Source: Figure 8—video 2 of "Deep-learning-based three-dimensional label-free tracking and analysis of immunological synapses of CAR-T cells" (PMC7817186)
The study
The authors image live cells without labels by optical diffraction tomography, which maps refractive index in 3D and converts it to protein density. A neural network (DeepIS) separates T cell, target cell and the synapse area between them.

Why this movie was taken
It pairs a human T cell carrying a CD19-specific chimeric antigen receptor (CART19) with a K562 leukaemia cell expressing CD19; another movie uses K562 without CD19. Left: 3D rendering, K562-CD19 purple, CART19 blue; colour shades follow refractive index and its gradient, and green appears to be the software-defined synapse. Right: 2D maximum projection of protein density (0 to 0.35 pg/fL), with the CART19 mask outlined in white. Inset "Synapse": face-on view of surface protein density in the software-defined synapse area (apparently the 0 to 0.05 pg/µm² bar). Printed clock, read as min:s, 00:00 to 16:32; the paper gives 3 to 8 s between tomograms for its dynamic datasets. Scale cube 5 µm.

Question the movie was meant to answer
How do the two cells interact over time, and do their contact, shape, position or protein density change?

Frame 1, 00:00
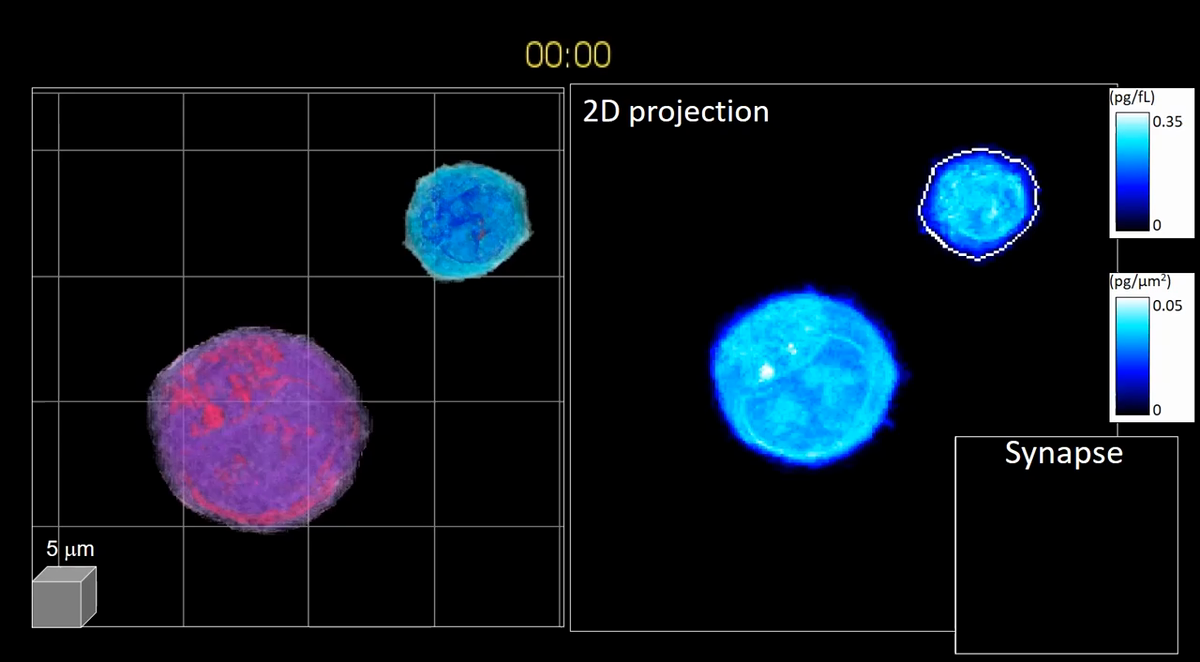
The T cell has not yet engaged its target. A gap still separates the CART19 cell from the K562-CD19 cell, and the synapse inset is empty. CART19 carries a synthetic receptor whose antibody-derived domain binds CD19 directly, without peptide-MHC. In other work, binding clusters the receptors and triggers phosphorylation of their CD3ζ tails. Calcium and actin signalling then spread the T cell over its target and bring the centrosome and lytic granules to the contact, where perforin and granzymes are released. Label-free tomography cannot identify those molecules; it can show whether contact forms, how it grows, and how cell shape and protein mass respond.

The T cell is compact and slightly angular, with a denser interior inside a thin, dilute rim and no clear leading edge or trailing uropod, so this frame gives no sign of its heading. The leukaemia cell, about 1.7 times wider, is round and looks intact. A curved line inside it is probably its nuclear envelope, and the denser patches within may be nucleoli. Its brightest spots could be dense granules or lipid droplets, since the conversion reads lipid as protein. Short projections from its surface, perhaps microvilli or small blebs, do not reach the T cell.

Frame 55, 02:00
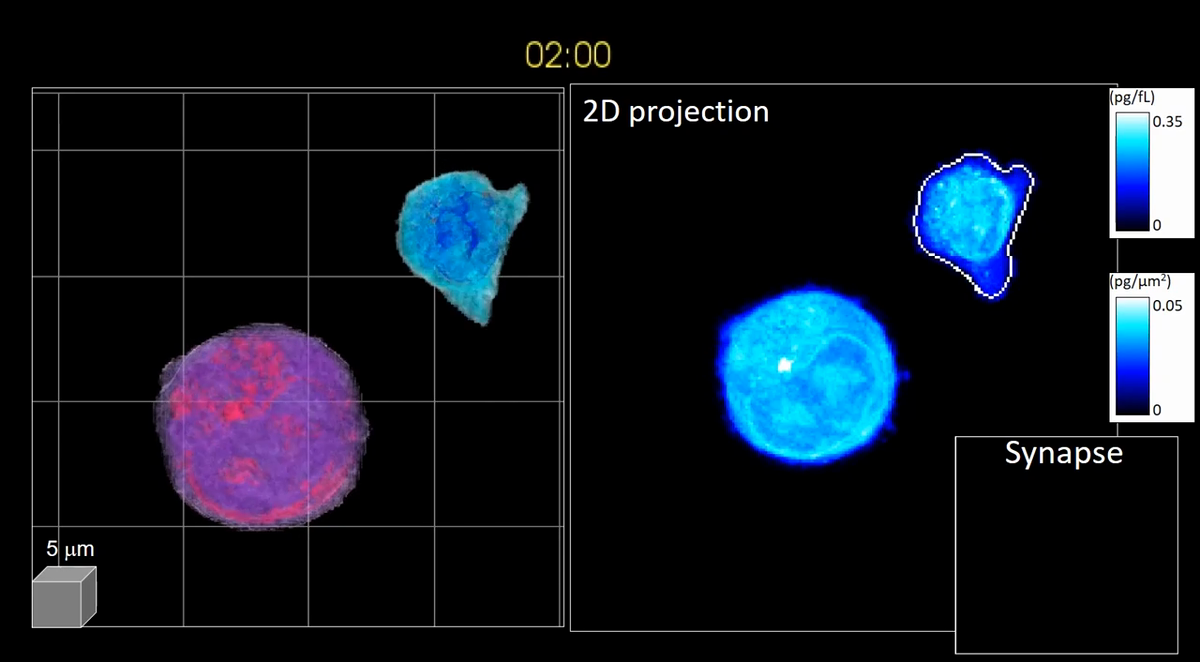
The CART19 cell has broken its symmetry and begun to probe its surroundings, still without touching the target. Within the first minute its compact outline sprouted several short corners. Most have since been withdrawn, leaving a small horn and a broad, tapering lobe that has persisted and been reshaped over roughly the last minute. Both hold dilute material while the denser body, probably mostly nucleus and organelles, stays behind. That fits thin, actin-driven protrusions, with Arp2/3 branching pushing membrane out and myosin helping to retract it, although actin is not seen here.

The larger lobe points past the leukaemia cell's flank rather than straight at it, and the body has barely moved, so this looks more like scanning than homing. CAR signalling is an unlikely trigger, since no contact is visible and the synapse inset remains empty.

The K562-CD19 cell keeps its round shape and overall density. Its brightest granule has drifted toward the presumed nuclear envelope, perhaps through ordinary organelle transport or slight cell rotation.

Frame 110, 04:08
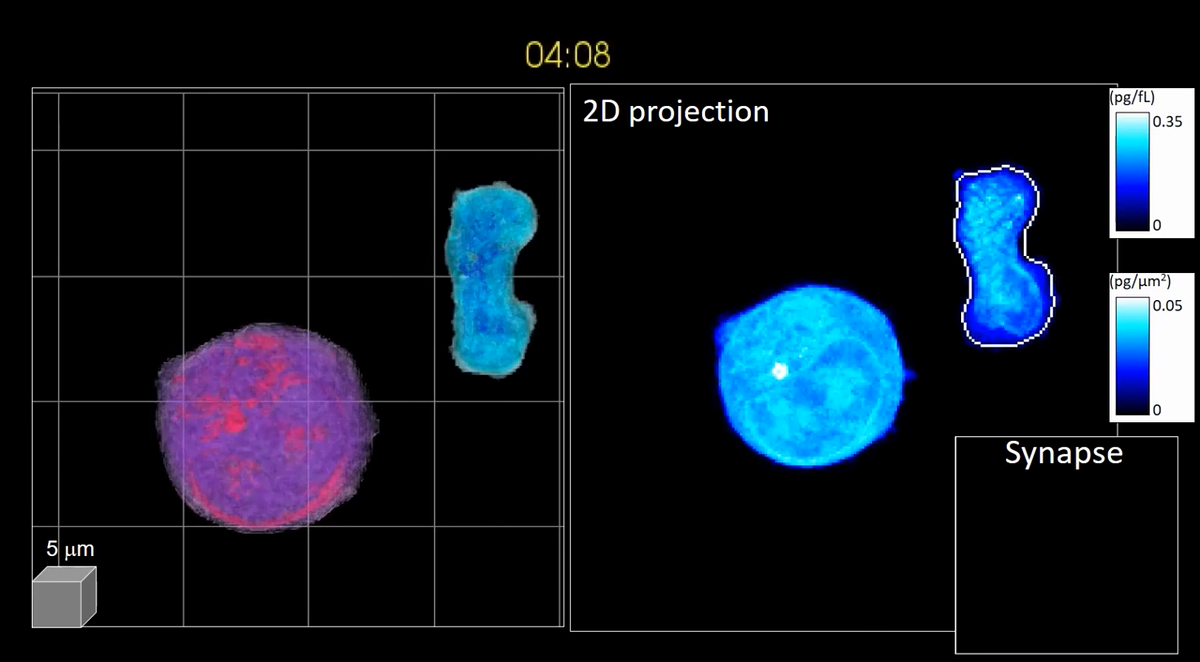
The CART19 cell has polarised and stretched, but it still hasn't engaged its target. It first pushed a pointed protrusion out on the side nearer the leukaemia cell, then withdrew it within about half a minute. The persisting lobe became one end of an elongated, two-lobed cell. That end has advanced by roughly 5 µm while the opposite end followed only partly, so it is probably the leading end. This fits amoeboid migration, with actin protrusion at the front and myosin contraction possibly shaping the waist.

A smooth, rounded, more dilute compartment now fills the leading lobe and is probably the nucleus, with granular material behind it. The nucleus has therefore probably followed the lobe forward since 02:00, when the dense body still lay behind it. In other migrating T cells, endo-lysosomes gather in the uropod (PMC13503823), which would fit the granular rear.

The cell's path runs alongside the target and the gap has narrowed by only about 1 µm, so directed homing remains unsupported. The K562-CD19 cell remains round and the synapse inset empty.

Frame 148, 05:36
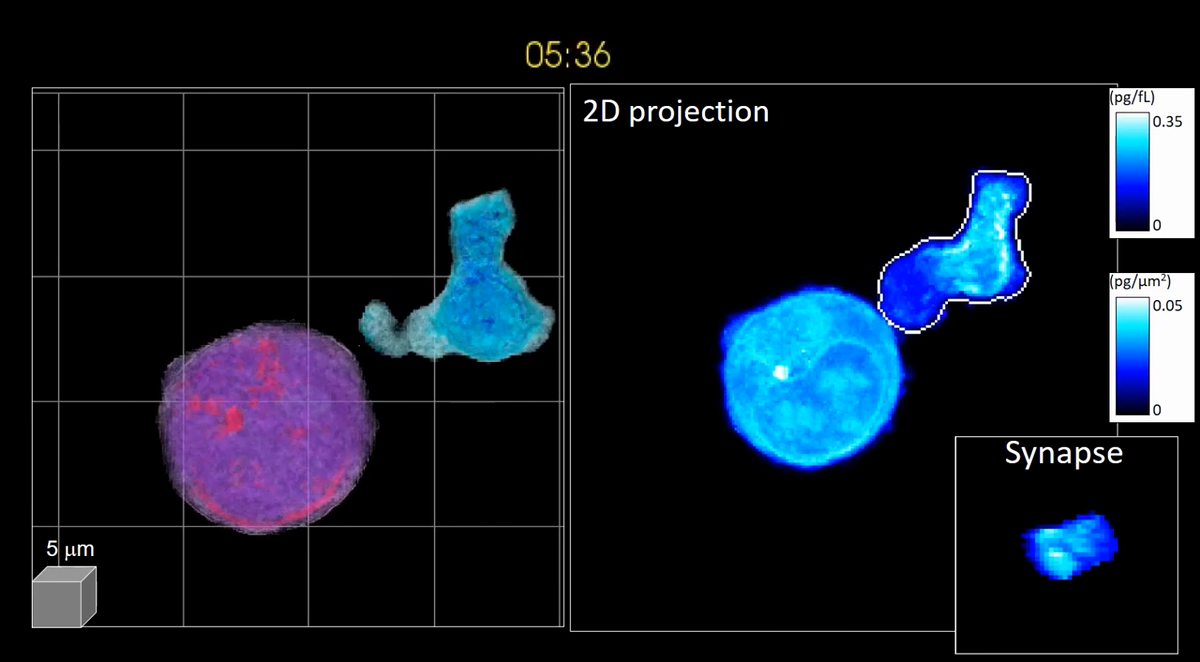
The CART19 cell has made its first contact with the leukaemia cell, by turning its front rather than moving its whole body. After about 04:48 the front put out two dilute protrusions, one toward the target and one away. The target-facing one advanced at roughly 10 µm/min, touched by about 05:20 and swelled into a broad foot, while the other shrank. This looks like scanning that became biased once one protrusion met CD19, although guidance before contact can't be excluded. The foot's low protein density fits an organelle-poor, actin-driven lamella; a pressure-driven bleb is possible.

The software-defined synapse has appeared and enlarged within about 16 s, suggesting early spreading, probably as CARs bind CD19. Its patches report protein mass, not receptor clusters. The 3D rendering still shows a gap but seems to lag the projection.

The dense body and narrow rear, probably a uropod, remain behind, so organelles have not visibly moved to the contact. The K562-CD19 cell shows no response.

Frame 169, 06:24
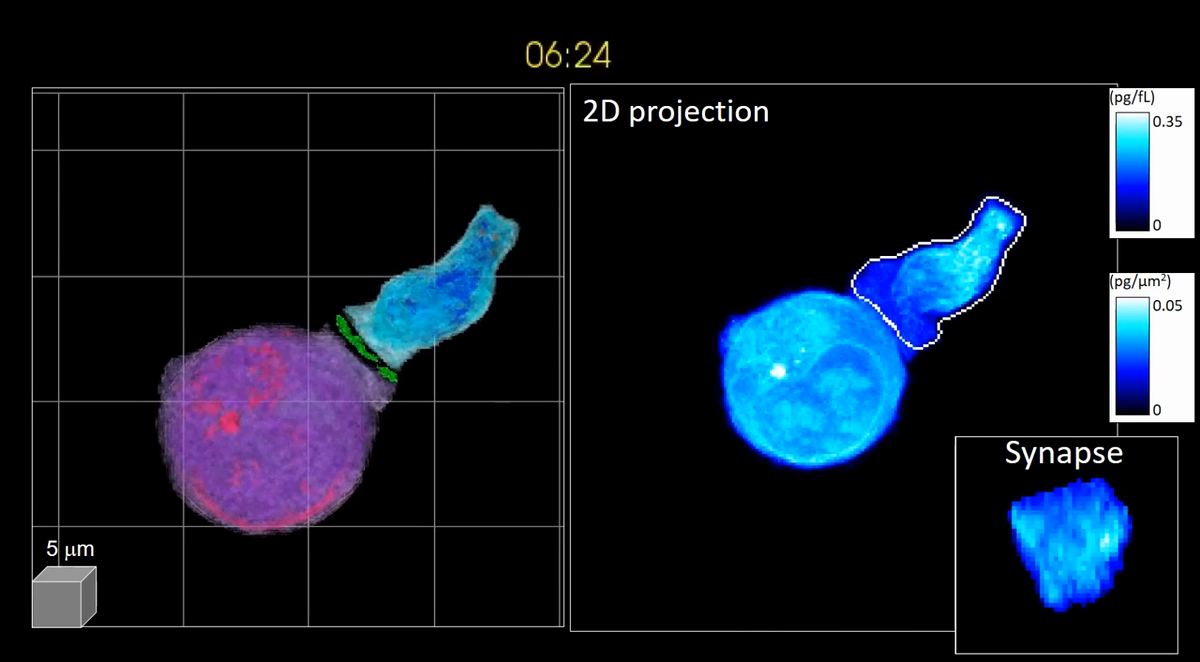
The CART19 cell has turned its first touch into a spreading synapse and pulled its body in line behind it. The rounded foot flattened by about 06:00 into a fan that now flares along the target on both sides. The software-defined synapse has grown roughly 2.5-fold in 48 s. Spreading along the target favours an actin-driven lamella over a simple bleb, probably sustained by CAR-CD19 binding and signalling. The interface boundary is approximate, because some dilute material just outside the mask may also belong to the T cell.

The side lobe facing away from the target was absorbed as the dense body moved into the foot, and the rear followed by a few micrometres. The rounded, presumed nuclear compartment now sits close behind the lamella, while the densest granular material remains mostly toward the narrow rear. Organelle polarisation to the synapse is therefore still not evident.

Protein patches within the synapse keep shifting, with no stable bull's-eye. The K562-CD19 cell stays round and intact, so the T cell is doing most of the deforming.

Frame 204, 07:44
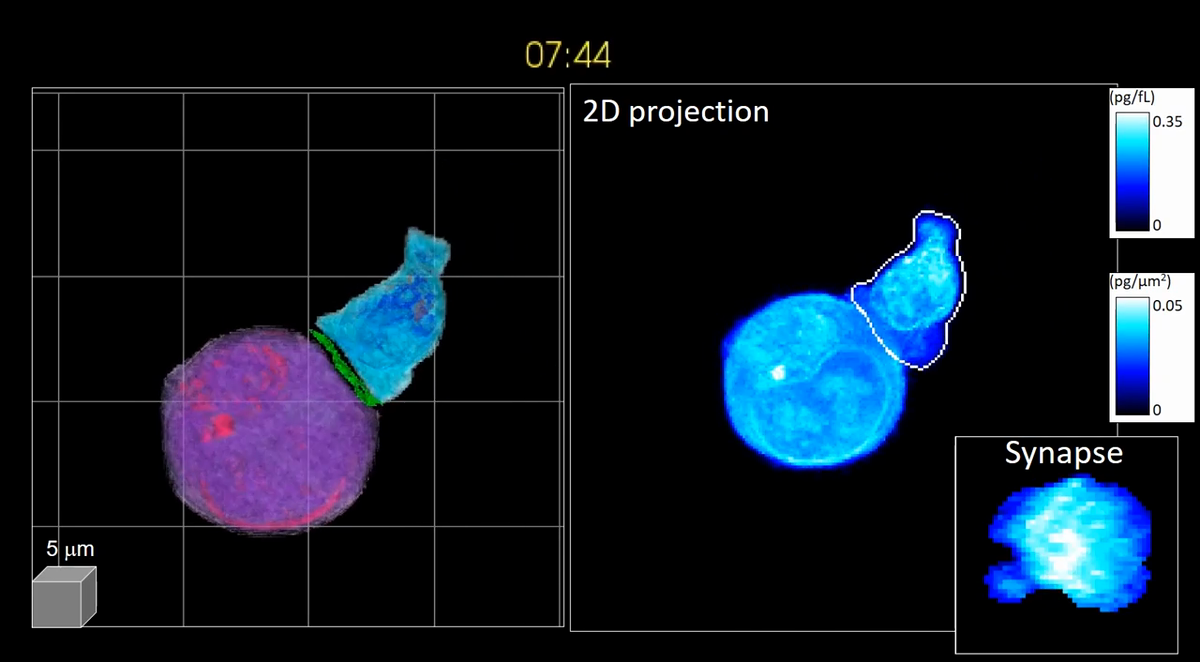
The CART19 cell is now drawing its body onto the synapse, moving from thin-lamella spreading to compaction against the target. Its length perpendicular to the contact has shortened by roughly a quarter as the narrow rear was pulled in and swung around. The rounded, presumed nuclear compartment has advanced into the foot and by 07:28 lies close to the interface. Rear myosin contraction, with adhesion anchoring the front, is a probable cause.

The synapse keeps spreading meanwhile: its face-on area grows by nearly half, although the contact seen from the side lengthens by only about a tenth. Much of the growth is therefore probably in depth, out of the side view. One lamellar edge has crept along the target while the opposite flank narrowed. From about 07:04, a protein-dense region persisted and broadened inside a more dilute margin, replacing the earlier shifting patches. Arrival of the dense body could explain much of this, so it need not mark CAR clustering or a classical bull's-eye.

Granular material has come forward with the body, but much remains beside or behind the nucleus, leaving granule polarisation unproven. The K562-CD19 cell remains round and dense, with no sign of lysis.

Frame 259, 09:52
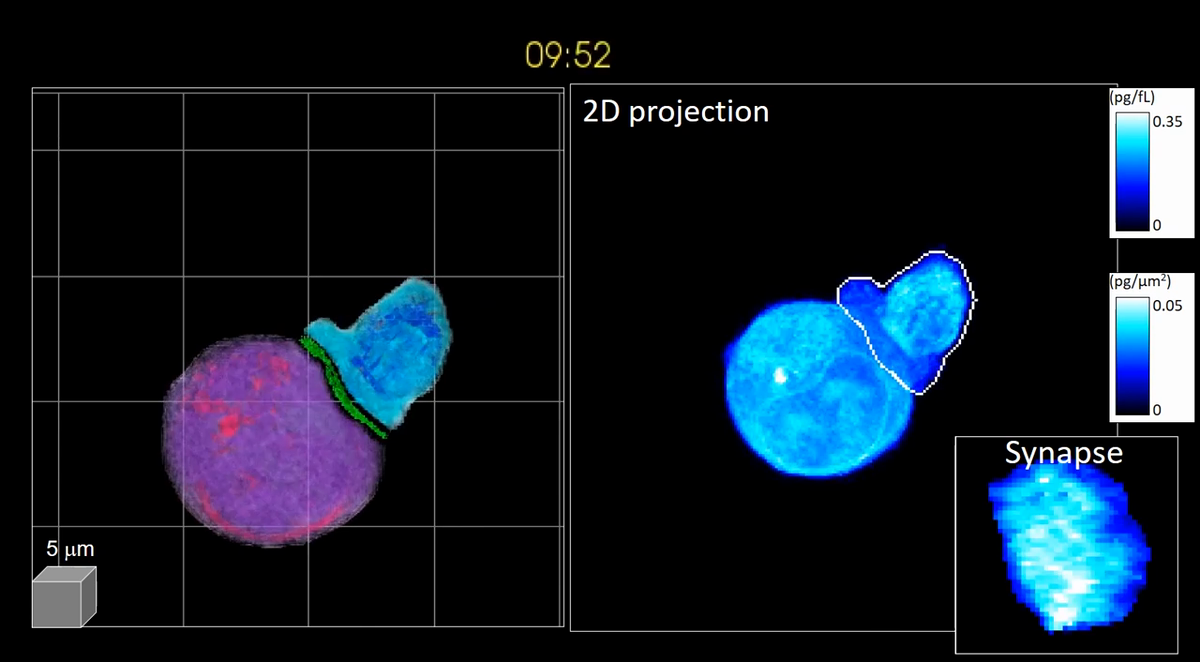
The CART19 cell is consolidating its synapse: it absorbs its trailing tail while its edge continues to probe the target. The narrow rear shortens gradually and is largely incorporated into a rounded body by 09:28, which fits loss of a migratory uropod, probably through cortical contraction. At the contact, a dilute lobe swells on one flank from about 08:00, then flattens after 08:48. The opposite flank next extends along the target and forms a rounded lobe by 09:52. This alternation suggests local actin protrusion and retraction, although a late bleb is possible.

The contact lengthens by about 20%, and its protein-dense region becomes more elongated and diffuse. Meanwhile, the presumed nucleus sits slightly farther back behind a wider dilute zone, so the earlier compaction toward the target did not continue. That clearer zone could hold actin-rich cytoplasm or leave room for the centrosome, but neither centrosome nor granule docking is resolved. The K562-CD19 cell remains intact, perhaps slightly flattened at the contact, with no visible lysis.

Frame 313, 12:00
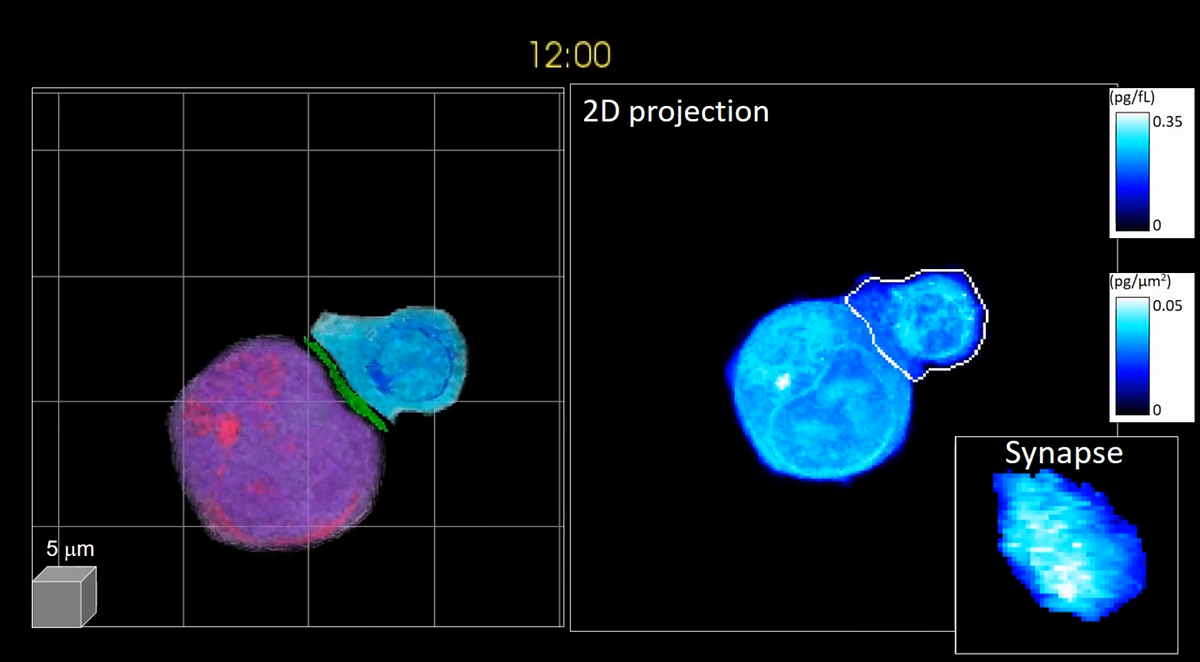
The CART19 cell holds its synapse while rounding up behind it, and the contact is no longer expanding. A dilute lobe bulges from one flank, largely away from the target, from about 10:16, then is mostly reabsorbed by 10:56. As it retracts, the elongated dense body rounds up and swings round the foot. A smaller bump follows on the opposite flank at 11:12, then flattens. These lobes could be actin ruffles or pressure-driven blebs, but neither adds lasting contact.

The interface ends about 10% shorter and somewhat straighter, so spreading has probably reached a plateau, with adhesion holding against cortical contraction. Its protein-dense region persists but keeps reshaping, without a stable ring.

The presumed nucleus is now a sharply outlined sphere, set back behind a dilute wedge of cytoplasm. Small dense granules still surround it, including on its far side, so wholesale granule convergence on the synapse is not evident. The K562-CD19 cell keeps its density and visible nuclear outline, with no sign of lysis about 6.5 min after contact.

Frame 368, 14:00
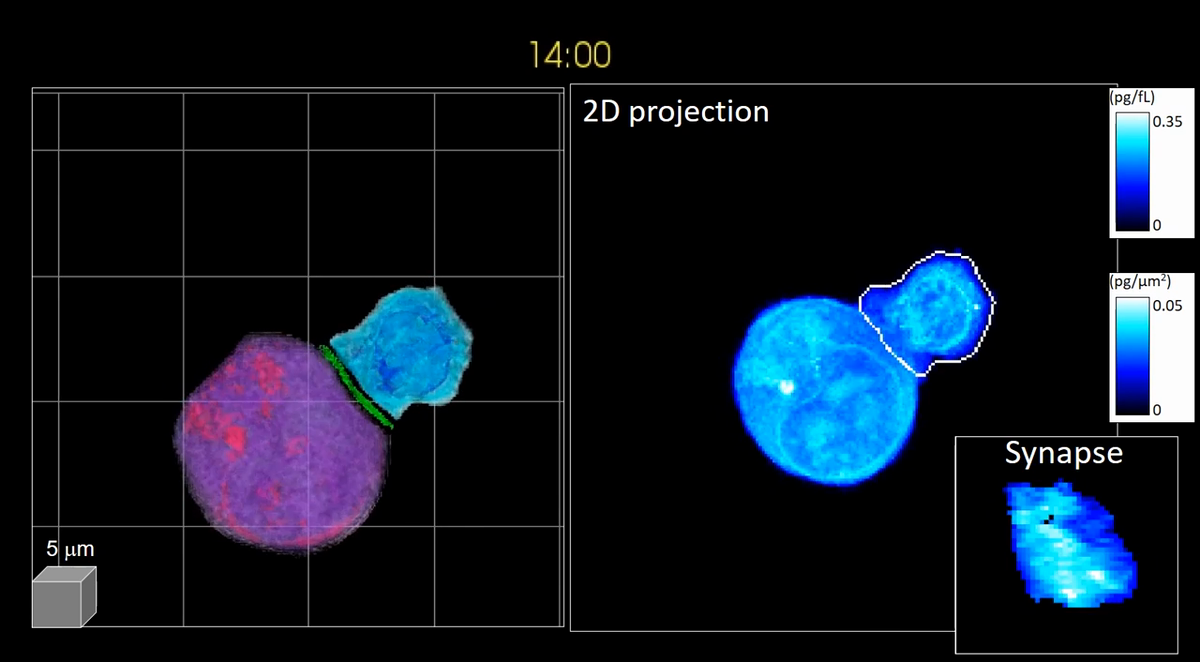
The CART19 cell contracts its synapse while staying firmly attached, and its target has begun to lose density. The contact ends roughly a tenth shorter and the software-defined synapse about a fifth smaller. The area falls gradually between 12:16 and 13:44, beginning as the small tip on one flank is pulled in, and spreading does not regain it. Actomyosin contraction after spreading is a likely cause, and other T cells often show such a phase, but shifts in the mask could contribute. A dilute lobe swells on the same flank by 14:00, so the edge is still active.

The rounded body has swung to sit more squarely behind the contact, without moving closer. Denser cytoplasm extends toward the foot around 13:04–13:20, but a dilute zone separates the presumed nucleus from the target again by 14:00. A bright granule lies on the nucleus's far side, which still argues against wholesale granule convergence.

The K562-CD19 cell keeps a smooth, unbroken outline, but from about 13:52 its interior becomes more dilute, by about 4% at 14:00, and its presumed nucleoli stand out more. The drop reaches both the synapse side and the far side, while the T cell's density holds, so a display change is unlikely. Water entry or protein leakage, perhaps through perforin pores, could explain this first sign of injury about 8.5 min after contact.

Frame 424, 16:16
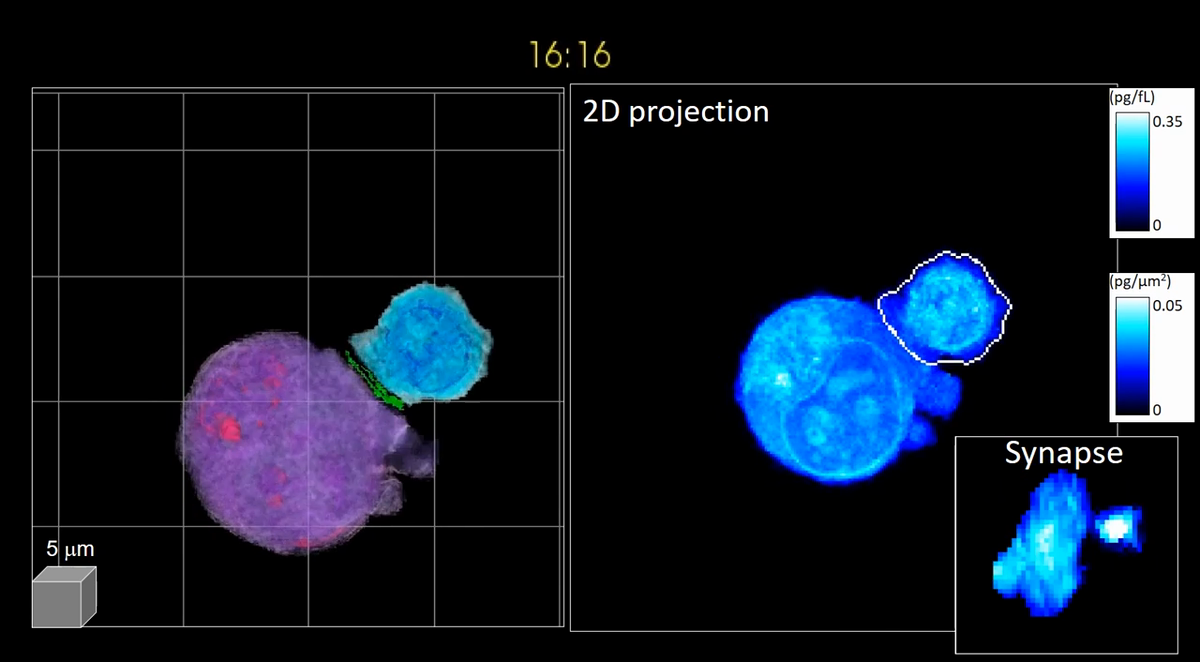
The K562-CD19 cell's injury has become visible at its surface. Its dilution, already under way, deepens to about 10% by roughly 14:45 and then levels off, affecting the whole cell and leaving the nuclear envelope and presumed nucleoli more distinct. A bleb emerges beside the synapse edge by 14:24, about 9 min after contact, and swells within 24 s. It nears full size by about 15:04 and persists with a changing outline, partly from segmentation, as a second bleb forms farther along by 15:52. Rapid swelling with smooth, dilute contents fits cytoplasm pushed out where membrane detaches from the weakened cortex.

Dilution before blebbing suggests that a leak or water entry came first. A 10% dilution needs only about 3% more diameter, so the nearly constant width does not exclude swelling. Other pore-forming agents cause both swelling and blebs (PMC5082891), which fits perforin damage, with calcium influx as a possible trigger for cortical weakening; neither is imaged. The plateau could mean that the membrane resealed or the cell reached osmotic balance, and death is not established.

The CART19 cell rounds up and draws in its foot, narrowing the contact while remaining attached and keeping its density. The synapse map splits by 16:16; nearby blebs may have confused segmentation, so this need not mean detachment.

